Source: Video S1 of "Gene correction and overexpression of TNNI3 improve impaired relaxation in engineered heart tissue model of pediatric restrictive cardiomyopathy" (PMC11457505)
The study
The authors made human induced pluripotent stem cells (iPSCs) from a child with restrictive cardiomyopathy carrying a heterozygous TNNI3 (cardiac troponin I) mutation, R170W. They turned them into cardiomyocytes and engineered tissues, and compared calcium and contraction with a gene-corrected isogenic line and a line overexpressing normal TNNI3.

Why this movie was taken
It is the representative calcium recording of the uncorrected patient line (R170W-iPSC-cardiomyocytes). Cardiomyocytes were sorted by flow cytometry, plated as a small drop on a fibronectin-coated glass-bottom dish, loaded with the calcium indicator Calbryte 590 AM (red, brighter when cytosolic calcium rises) and electrically stimulated at 1 Hz. Live confocal imaging, 25x oil objective, 37 °C. Single panel, one colour; no clock or scale bar in the frames shown, and the frame interval is not stated.

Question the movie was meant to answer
How does the calcium signal in the patient-derived cardiomyocytes change over time during 1 Hz pacing?

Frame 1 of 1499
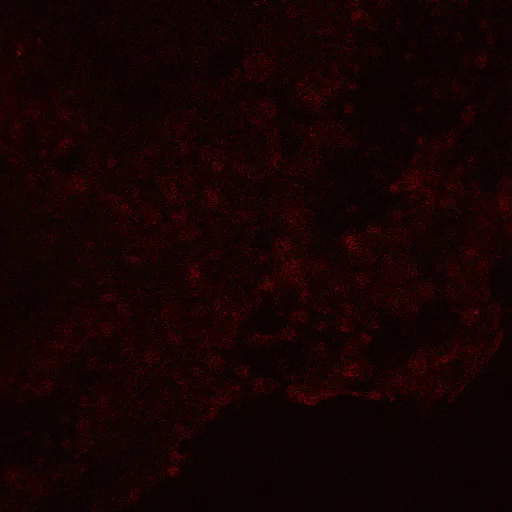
These patient iPSC-cardiomyocytes form a crowded, probably electrically coupled sheet that appears to be at rest between beats, with low cytosolic calcium. Calbryte 590 is faint throughout the sheet. It is slightly stronger in scattered cell bodies and along the sheet's free edge, where thicker cell packing or uneven dye loading could explain it as well as higher calcium. Beyond that edge the dish is bare, and dark gaps within the sheet are either cell-free or hold cells out of focus or poorly loaded.

In cardiomyocytes generally, each action potential opens L-type channels, and the entering calcium triggers ryanodine receptors to release more from the sarcoplasmic reticulum. Calcium binds troponin C, which pulls troponin I off actin so that myosin can engage; SERCA and the sodium-calcium exchanger then clear it and the cell relaxes. R170W lies in troponin I, the inhibitory switch, so it could impair relaxation and, because troponin also buffers calcium, alter the transient's shape.

Pacing at 1 Hz tests how uniformly calcium rises, how fast it falls, and whether it returns to baseline before the next stimulus. One frame cannot separate true diastole from weak loading; a sheet-wide rise from this level would settle it.

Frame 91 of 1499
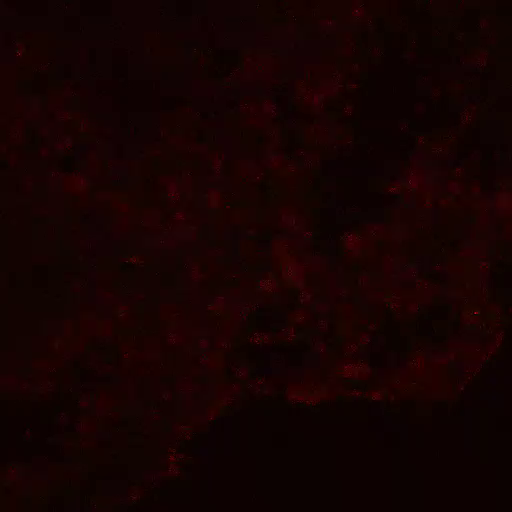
The sheet fires one complete calcium transient and relaxes, which settles the earlier doubt: the first frame was diastole, not weak loading. Cytosolic calcium is still low at frame 16, but by frame 31 Calbryte has risen across nearly the whole sheet, as expected if one stimulus excites all the cells or spreads through gap junctions; this sampling cannot tell these apart. Release by L-type channels and ryanodine receptors probably drives this fast upstroke.

Calcium is still high at frame 46, with some central cells brighter than before, then falls by 61 and is close to its starting level by 76 to 91. The decline is slower than the rise, consistent with SERCA and the exchanger working against calcium bound to troponin and dye. It is also uneven, with a few cells beside the gaps staying brighter at 61. The gaps stay mostly dark at the peak, so they hold few loaded, responsive cells. Without the corrected line, none of this can be assigned to R170W.

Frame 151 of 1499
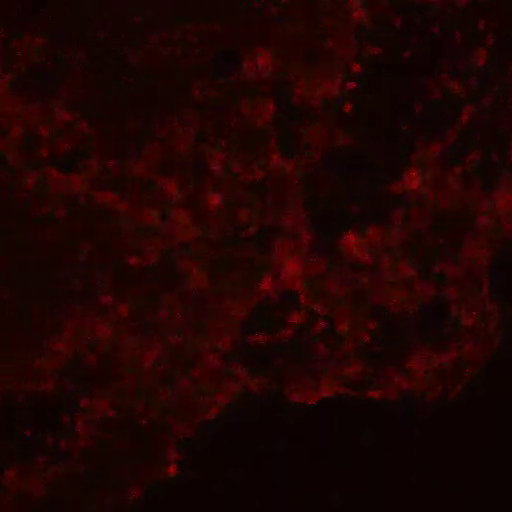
The sheet fires a second transient after a true diastolic pause, so calcium is cleared before the next beat. Calbryte stays low from frame 91 to 111, perhaps still sinking slightly, then is up across the whole sheet by 121. The first upstroke fell between frames 16 and 31, so beats are roughly 80 to 105 frames apart; if each stimulus captures one beat, that is about one second.

The rise takes ten frames or fewer, but calcium stays high through 141 and is only partly cleared by 151. A prolonged peak could reflect continuing release or slow removal, or dye binding. Cell clusters bordering the central gaps brighten further after 121 and remain the brightest at 151, as on the first beat, suggesting a lasting local difference in clearance, loading or thickness; contraction shifting focus could contribute. Small rounded cells inside the gaps rise and fall too, so the gaps are less empty of responsive cells than I said.

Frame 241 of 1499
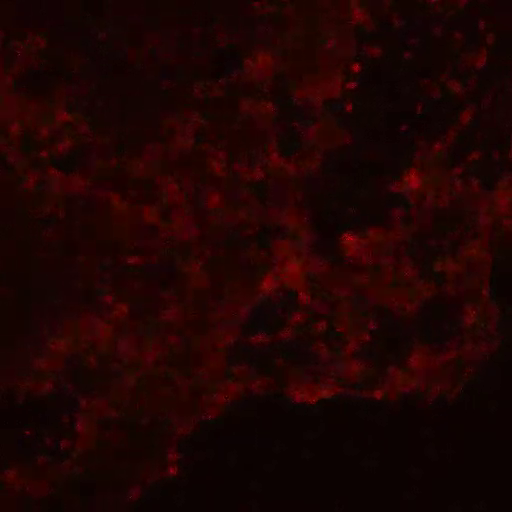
The sheet finishes relaxing and then fires a third transient, so the patient cells repeat the same calcium cycle. Calbryte is near baseline by frame 166, with a faint residue in the clusters beside the central gaps that fades further by 181 to 196. Most calcium is thus removed early, with a weak tail. That is what clearance by SERCA and the exchanger would give, with slow unloading of troponin or dye possibly adding to the tail.

Between 196 and 211 calcium rises across the sheet again, and the gap-bordering clusters climb further by 226. By 241 they have dimmed but still stand out, much as at 151. The first and third upstrokes put the average beat at roughly 82 to 98 frames, tightening my earlier estimate; with 1:1 capture that is one second. Calcium is clearly elevated for perhaps half of each cycle, leaving a real diastole. I see no skipped beat or obvious alternation, though three beats are few. Whether this decay is abnormal still needs the corrected line.

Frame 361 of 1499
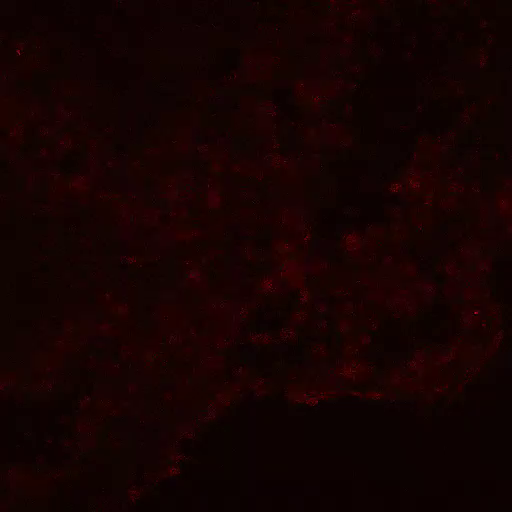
The patient cells fire a fourth transient at the same rhythm. After the third beat Calbryte stays near baseline across the sheet from frame 271 to 293, so calcium handling resets before the next stimulus. One small spot on the free edge is the exception: it flashes at 280 to 286, for roughly 0.1 s if a beat is one second, while its neighbours stay at rest. The same spot also rises with the beat, so this is probably spontaneous calcium release confined to part of one cell. The sheet has lit up by 305, and the gap-bordering clusters climb further to 316, so a fast initial release is followed by a slower rise there. Scattered round cells inside the gaps join within the same interval; if truly isolated, they were probably excited directly by the field, though unseen contacts could relay the beat.

The steepest fall comes between 327 and 339, and a weak tail shrinks through 350 to 361, the same fast-then-slow clearance as before. Four upstrokes now put the average beat at about 87 to 96 frames, consistent with 1:1 capture. The cells show no obvious dropout, alternation or diastolic build-up, but steady pacing alone does not show their decay to be normal.

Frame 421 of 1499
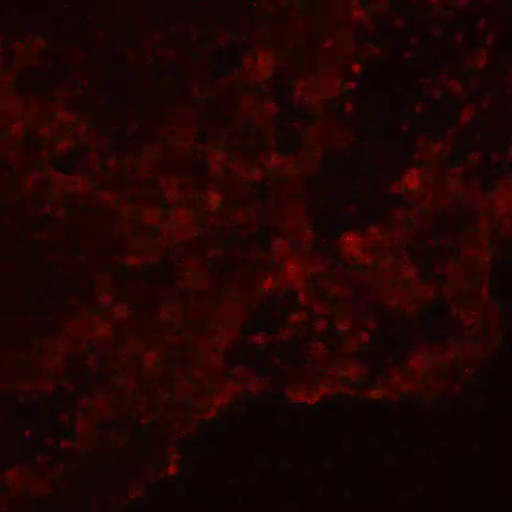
The patient cells fire a fifth transient, this time caught partway through its upstroke. Calcium stays diastolic from 361 to 381. At 391 the sheet has lit up unevenly: several cells appear as bright rings around dark centres, which fill in by 401. Cytosolic calcium probably rises first and nuclear calcium follows by diffusing in through nuclear pores, as is known in other cardiomyocytes, though compression may exaggerate the rings without a nuclear marker to check.

The large rounded cell mass beside the central gap also lags, faint at 391 but among the brightest by 401 to 411. Slow filling of cell interiors may therefore explain part of the later climb I described there. The upper sheet and its scattered round cells trail the lower margin at 391, which could be a spreading excitation or just the confocal scanning line by line.

Calcium is clearly falling by 421, with the gap-bordering cells again last to dim. Five upstrokes narrow the average beat to about 88 to 94 frames, still without dropout.

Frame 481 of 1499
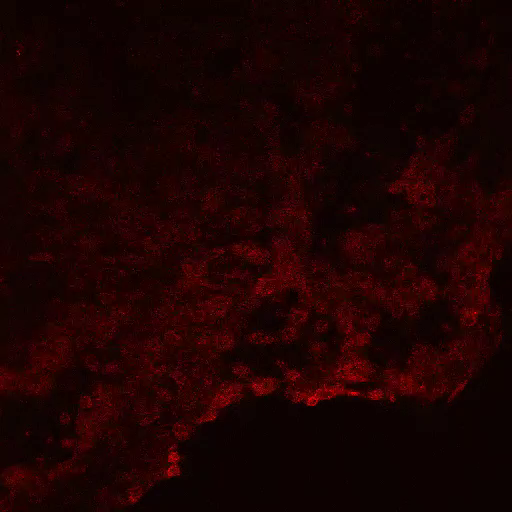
The patient cells complete their fifth relaxation, rest in diastole and begin a sixth transient. Calbryte falls most steeply from frame 421 to 431, then a weak tail fades through 451 and the sheet stays dim to 471, so calcium removal again finishes before the next stimulus. The free-edge spot that flashed before the fourth beat flashes again at 441 and is nearly gone by 451, without spreading. Its return at one place argues against a passing particle and fits a repeated, confined calcium release that triggers no beat.

By 481 calcium has risen strongly in the lower sheet and its margin while the upper sheet lags, as at 391. A wave from the margin remains possible, but at usual cardiac conduction speeds it would probably cross so small a field within one scan, so line-by-line scanning is the likelier cause. A cell beside the upper gap again shows a dark centre, supporting cytosol-before-nucleus filling.

Six upstrokes give an average beat of 88 to 93 frames, without dropout.

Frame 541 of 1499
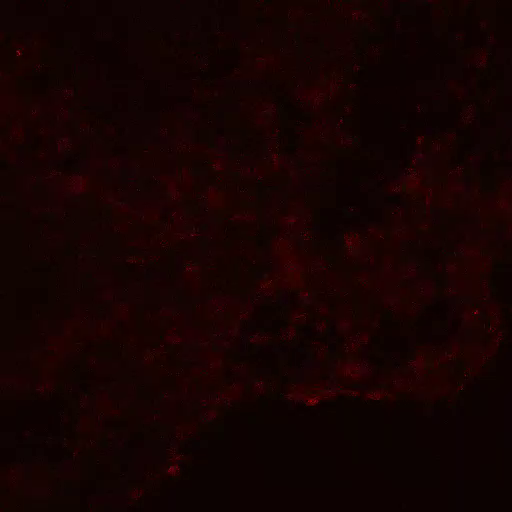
The patient cells finish their sixth transient and return to diastole. The upper sheet and its scattered round cells, lagging at frame 481, have caught up by 491, so the whole sheet responds. Calcium then stays high to 501 while the large rounded mass beside the gap still brightens slightly. The sharpest fall comes by 511. If one beat is one second, ten frames are roughly 0.11 s, so calcium stays near peak for at least that long and most is removed within about the next 0.2 s.

At 521 the remaining Calbryte sits mainly in small, compact, scattered spots, which fade through 531 to 541. These may be nuclei: in other cardiomyocytes, nuclear calcium rises late and falls late because it must leave through the pores (PMC10046765). This would fit the earlier dark centres, but thick, rounded or heavily loaded cells could look the same. The weak tail may therefore be partly nuclear rather than slow cytosolic clearance. The fixed free-edge spot flashes once more at 535 to 541, again without recruiting its neighbours, so local release continues there in diastole.

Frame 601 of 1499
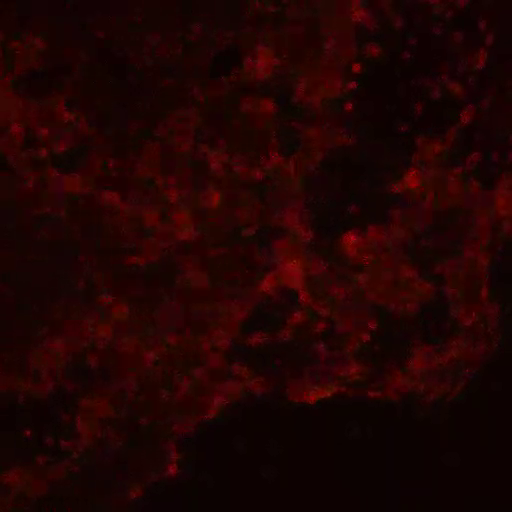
The patient cells rest through frame 561 and then fire a seventh transient, so they again reset calcium before the next beat. At 571 Calbryte is up in the lower sheet and free margin but barely in the upper sheet, which catches up by 581. This is the third upstroke caught lower-first. A fixed wave origin would repeat that way, but so would a scan locked to the pacing: about 500 distinct frames in 1499 means roughly 30 scans per beat, or some 33 ms per scan, slow enough for the scan to straddle the upstroke.

Some margin cells at 571 again show dim centres that fill by 581, supporting late nuclear filling. Calcium stays high to 591, with the rounded mass still climbing, and has clearly dropped by 601, about 0.33 s after the upstroke was caught, as on the two previous beats. The transient's duration is therefore stable at this sampling. Seven upstrokes average 88 to 92 frames per beat.

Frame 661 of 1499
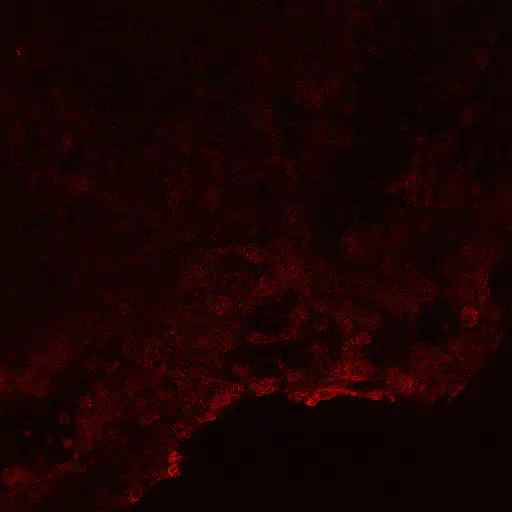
The patient cells clear their seventh transient, rest, and start an eighth. Calcium falls most sharply from frame 601 to 611, leaving Calbryte mainly in small compact spots that fade by 621 to 631. The same pattern appeared at this point of the previous beat, so late-emptying compartments, possibly nuclei, seem a regular part of relaxation. The sheet is diastolic from 641 to 651.

The fixed spot on the free edge flares at 621 and is gone by 631, as it did at 441. It did not spread into a beat, so a confined calcium release in that cell remains the best reading.

At 661 calcium has risen in the margin and lower sheet while the upper sheet is still near rest. The limit of the lit region is nearly level and has stepped toward the margin at each sampled upstroke since 391. That is what line-by-line scanning gives when the beat arrives slightly later in each scan, so the apparent lower-first spread is probably not conduction. A few margin cells again show dimmer centres. Eight upstrokes average 89 to 92 frames per beat, with no dropout.

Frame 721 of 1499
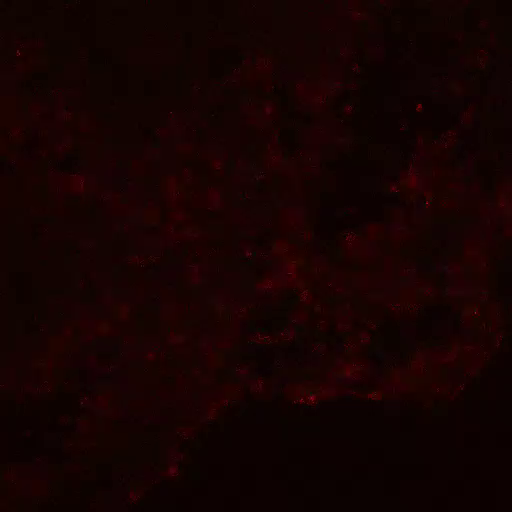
The patient cells complete their eighth transient and return to diastole on much the same schedule as before. The upper sheet, still near rest at frame 661, has joined by 671, so excitation again reaches every region that normally responds. Calcium stays high to 681 and has fallen sharply by 691, about 0.33 s after the upstroke was caught.

By 701 Calbryte persists mainly in compact spots across the sheet, including within the gap-bordering clusters, and these fade through 711 to 721. This third similar decay strengthens the case for late-emptying compartments, but calling them nuclei still needs a nuclear marker.

The large rounded mass stays in place while it dims unevenly: its body fades first and one compact spot near its gap-facing edge lasts longest. That again fits a late-emptying compartment rather than visible shortening, so this beat gives no measure of relaxation, the step R170W might affect. A brief flash at the free-edge spot around 706 does not spread before 721.

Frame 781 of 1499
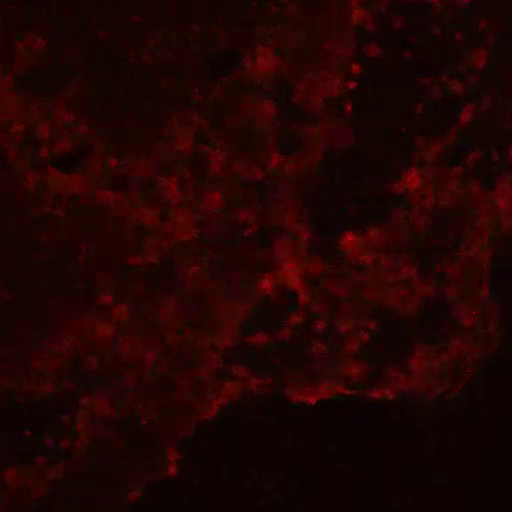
The patient cells stay in diastole through frame 741 and then fire a ninth transient. At 751 Calbryte has risen strongly only along the free margin, with some cells as bright rims around dimmer centres, while the gap-bordering clusters remain near rest. The whole sheet is up by 761, about 0.11 s later, and the rounded mass climbs further to 771. Calcium has dropped broadly by 781, with that mass and its neighbouring clusters again slowest to dim.

The activated area was broader when the upstroke was sampled at 391 and is now mainly marginal, so the beat arrives slightly later relative to this 90-frame sampling. The true period is thus just over 90 frames, and scanning is nearly, not exactly, locked to pacing. The apparent delay from margin to upper sheet equals one whole scan, about 33 ms, a match that a wave would reach only by coincidence. The sheet is therefore probably excited almost at once, by the field or by conduction too fast to resolve here. Nine beats show no dropout.

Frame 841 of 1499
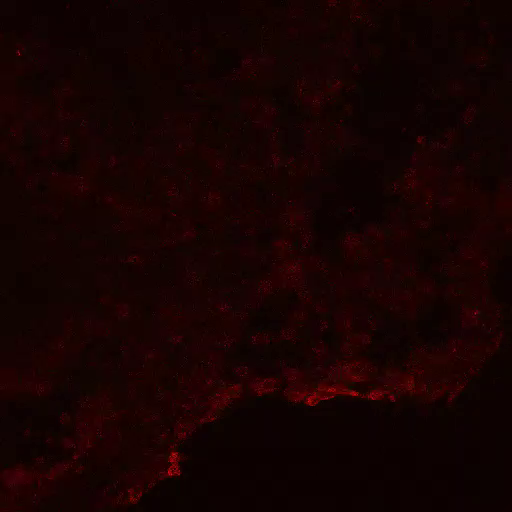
The patient cells finish their ninth relaxation, rest, and begin a tenth transient. Calcium drops most steeply from frame 781 to 791, leaving Calbryte in compact spots, including cells around the lower gap. These fade through 801 to 811, and the sheet stays diastolic to 831. This repeats the fast bulk removal and late-emptying compartments of earlier beats, with no visible calcium build-up.

At 841 calcium is rising mainly along the free margin, while the gap-bordering clusters remain near rest. The activated area looks weaker than at 751, as a period slightly over 90 frames predicts. In the last-scanned part of the sheet, cells set back from the edge are dim but have risen by as large a fraction of their own beat as the edge cells, which is scan delay, not a wave led by the margin. Beside the lower gap, though, the edge strip is ahead of cells just inside it, by probably a few milliseconds.

The free-edge spot, bright again at about 800, triggers no beat. Ten upstrokes average 89 to 92 frames per beat, with no dropout.

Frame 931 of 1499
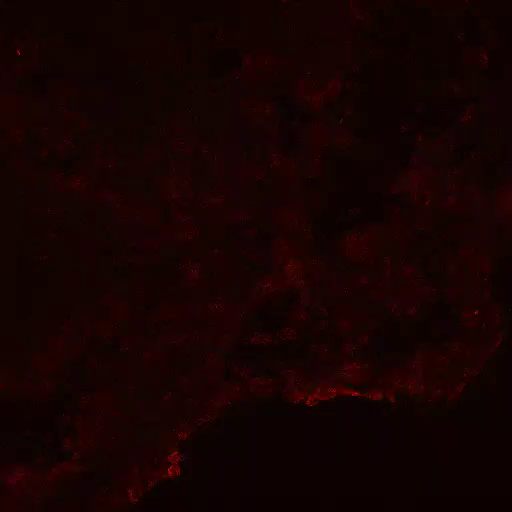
The patient cells complete their tenth transient, recover fully, and are just starting an eleventh. The calcium rise that was mostly marginal at frame 841 has reached the whole sheet by 856. It is clearly falling by 871, when the gap-bordering clusters hold the most Calbryte, and has shrunk to faint compact spots by 886. The sheet is diastolic at 901 to 916, so clearance keeps pace with stimulation.

At 931 calcium is rising again, most visibly in a thin strip and a small knot of cells on the free margin. The response is weaker than at 841, as a period just over 90 frames predicts. Sheet cells at the knot's scan level have also reached about half of their own beat amplitude; they only look quiet because their signal is weaker, probably from lighter loading or a thinner layer in focus. The knot therefore does not fire first. The strip beside the lower gap is ahead of the cells just inside it, so those edge cells may activate or fill slightly sooner. Eleven upstrokes average 89 to 91 frames, without dropout.

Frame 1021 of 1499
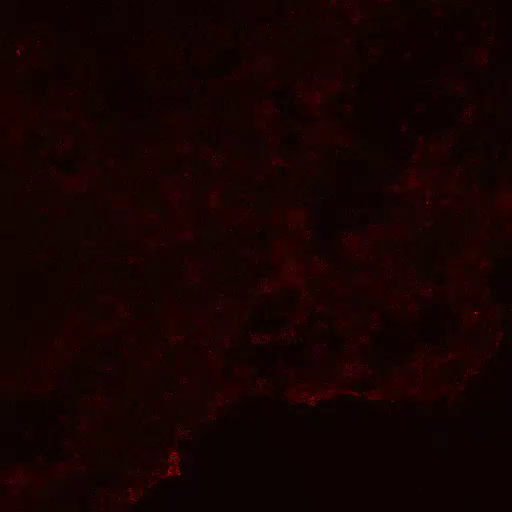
The patient cells complete their eleventh transient, rest in diastole, and are just beginning a twelfth. Calcium that had risen only in the lowest cells at frame 931 fills the whole sheet by 946, including the round cells inside the gaps, and is already falling by 961, with the rounded mass and gap-bordering clusters holding the most Calbryte. By 976 mainly compact spots remain, again consistent with late-emptying nuclei, and these fade through 991 to 1006. Clearance thus still finishes well before the next beat. The fixed free-edge spot flashes at about 985 while its neighbours relax.

At 1021 the small knot of margin cells has brightened since 1006, while the marginal strip is weaker than at 931 and the rest of the sheet is near rest. Cells at the knot's level inside the sheet look dim but have risen by nearly the same fraction of their beat, so the last-scanned cells have simply caught the upstroke first and heavier signal makes the knot stand out. With no sheet-wide rise by 1021, the average beat must be at least 90 frames, confirming the suspected drift.

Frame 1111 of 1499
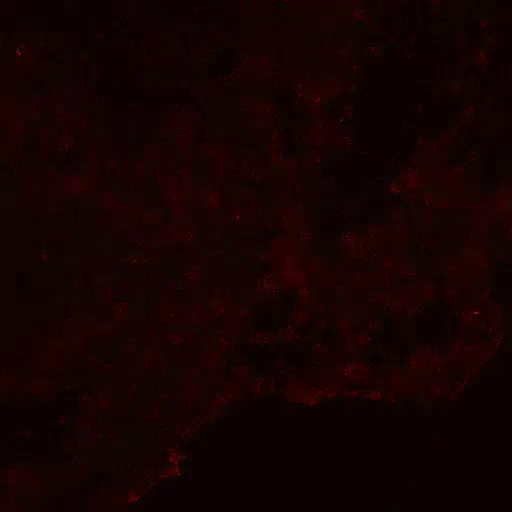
The patient cells complete their twelfth transient and rest in diastole, with no clear thirteenth upstroke by 1111. Calbryte is high across the whole sheet at 1036, including the round cells inside the gaps. This supports reading the marginal rise at 1021 as the start of that beat, not flicker. Calcium is already falling by 1051. By 1066 mainly compact spots and the gap-bordering cells remain, and these fade through 1081 to 1096, the same fast bulk removal with a weak, possibly nuclear, tail.

With peak and resting levels looking much as before, calcium entry and extrusion probably balance on each beat and the sarcoplasmic reticulum refills in time, though neither is measured directly.

The margin knot stays faintly visible at rest, favouring heavier loading or thickness there as one reason small early rises show first. The fifth upstroke was under way at 391, but the thirteenth is not clearly so exactly 720 frames later, so the period slightly exceeds 90 frames.

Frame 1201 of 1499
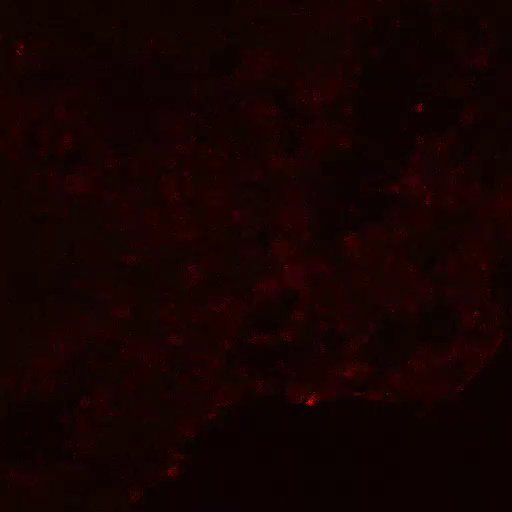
The patient cells complete a thirteenth transient and return to diastole, so at this sampling 1 Hz pacing still meets cells that release and clear calcium fully on each beat. Calbryte jumps across the whole sheet between frames 1111 and 1126, including the round cells inside the lower gap. It is falling by 1141, while the rounded mass and gap-bordering clusters stay brightest. By 1156 mainly compact spots remain, again possibly nuclei, and they fade through 1171 to 1186. Peak and rest show no obvious run-down or build-up.

The fixed free-edge spot is bright at 1156, weaker by 1186 and brightest at 1201, with neighbouring cells near rest. Cells scanned after it in the same frame are still at rest too, so the 1201 flare is not the fourteenth upstroke. It is probably another local calcium release; in other human iPSC-cardiomyocytes, calcium sparks tend to recur at the same site (PMC3567046). A damaged or calcium-overloaded cell could do this.

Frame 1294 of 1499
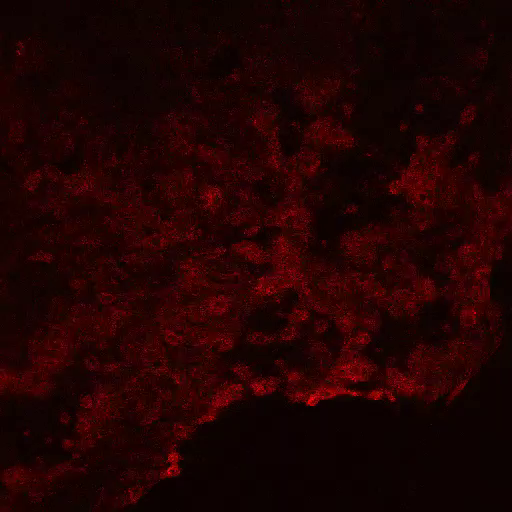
The patient cells fire a fourteenth transient, relax fully, and are caught partway through a fifteenth upstroke. Calcium is high across the sheet at 1217 and falling by 1232. Compact spots dominate the residual signal at 1247, and the sheet is diastolic by 1279, so release and removal still balance with no visible run-down.

At 1294 Calbryte is up in the lower and middle sheet, but the upper sheet lags and the rounded mass is still faint. Several cells again form rings around dark centres. One cell in the lower gap shows such a ring now and held a spot at 1247, modest support for nuclei that fill and empty late.

This stage resembles frame 391, ten beats earlier, giving about 90.3 frames per beat; the beat has slipped by about one scan and the lit region has returned to where it was. The free-edge spot flashes alone at about 1255 and then rises with its neighbours at 1294. It therefore belongs to a live, excitable cell that also releases calcium locally between beats.

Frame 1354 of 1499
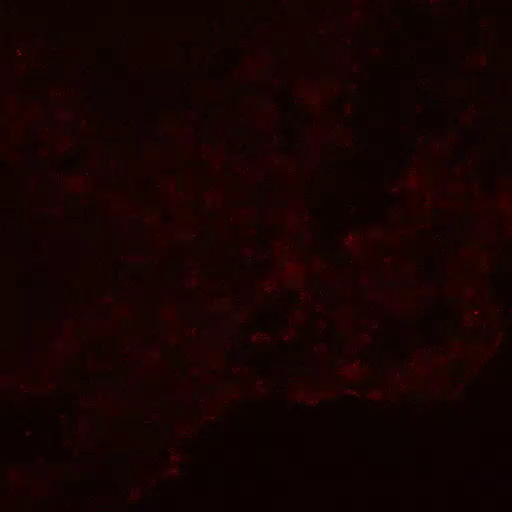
The patient cells complete their fifteenth transient and relax to diastole, matching the first beats in sequence and approximate timing. The lagging upper sheet has joined by frame 1304, and many of the dark-centred cells have filled, as expected if nuclear calcium follows cytosolic calcium. At 1314 the free margin is already dimming slightly while the rounded mass stays at its peak. That mass was faint at 1294 although sheet cells at the same scan level were lit, so scan delay cannot explain its lag; late excitation, slow filling of a thick mass, or contraction bringing it into focus could.

Calcium falls most steeply by 1324, about 0.33 s after the upstroke was caught, as on earlier beats. Compact spots dominate by 1334 and most fade by 1344 to 1354, but a few in the lower gap and the mass persist. Such a late remnant may reflect heavy dye loading as well as slow nuclear emptying. No extra release spreads, and no build-up is visible.

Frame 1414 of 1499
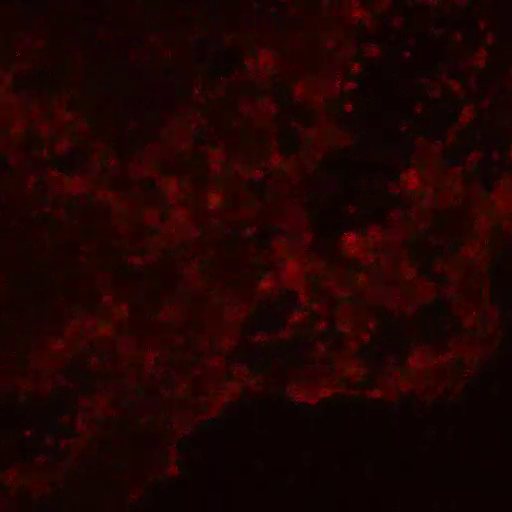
The patient cells empty the last residue of their fifteenth transient, rest, and fire a sixteenth. The late spots in the lower gap and rounded mass weaken through frame 1364, but faint traces in the gap cells remain at 1374, just before the next beat. That constant remainder is more likely heavy dye loading than calcium still being cleared, while the fading part still fits slow, possibly nuclear, emptying.

At 1384 Calbryte is up in the lower and middle sheet, several cells are rings around dim centres, and the upper sheet lags. The rounded mass is again dimmer than lit sheet cells at its level, then becomes among the brightest by 1394 to 1404. This repeats its delay at 1294, so the lag is probably a property of that mass, such as thickness or slow filling.

Calcium has dropped broadly by 1414, about 0.33 s after the upstroke was caught, as before. Transient timing is unchanged across sixteen beats, with no dropout or visible build-up.

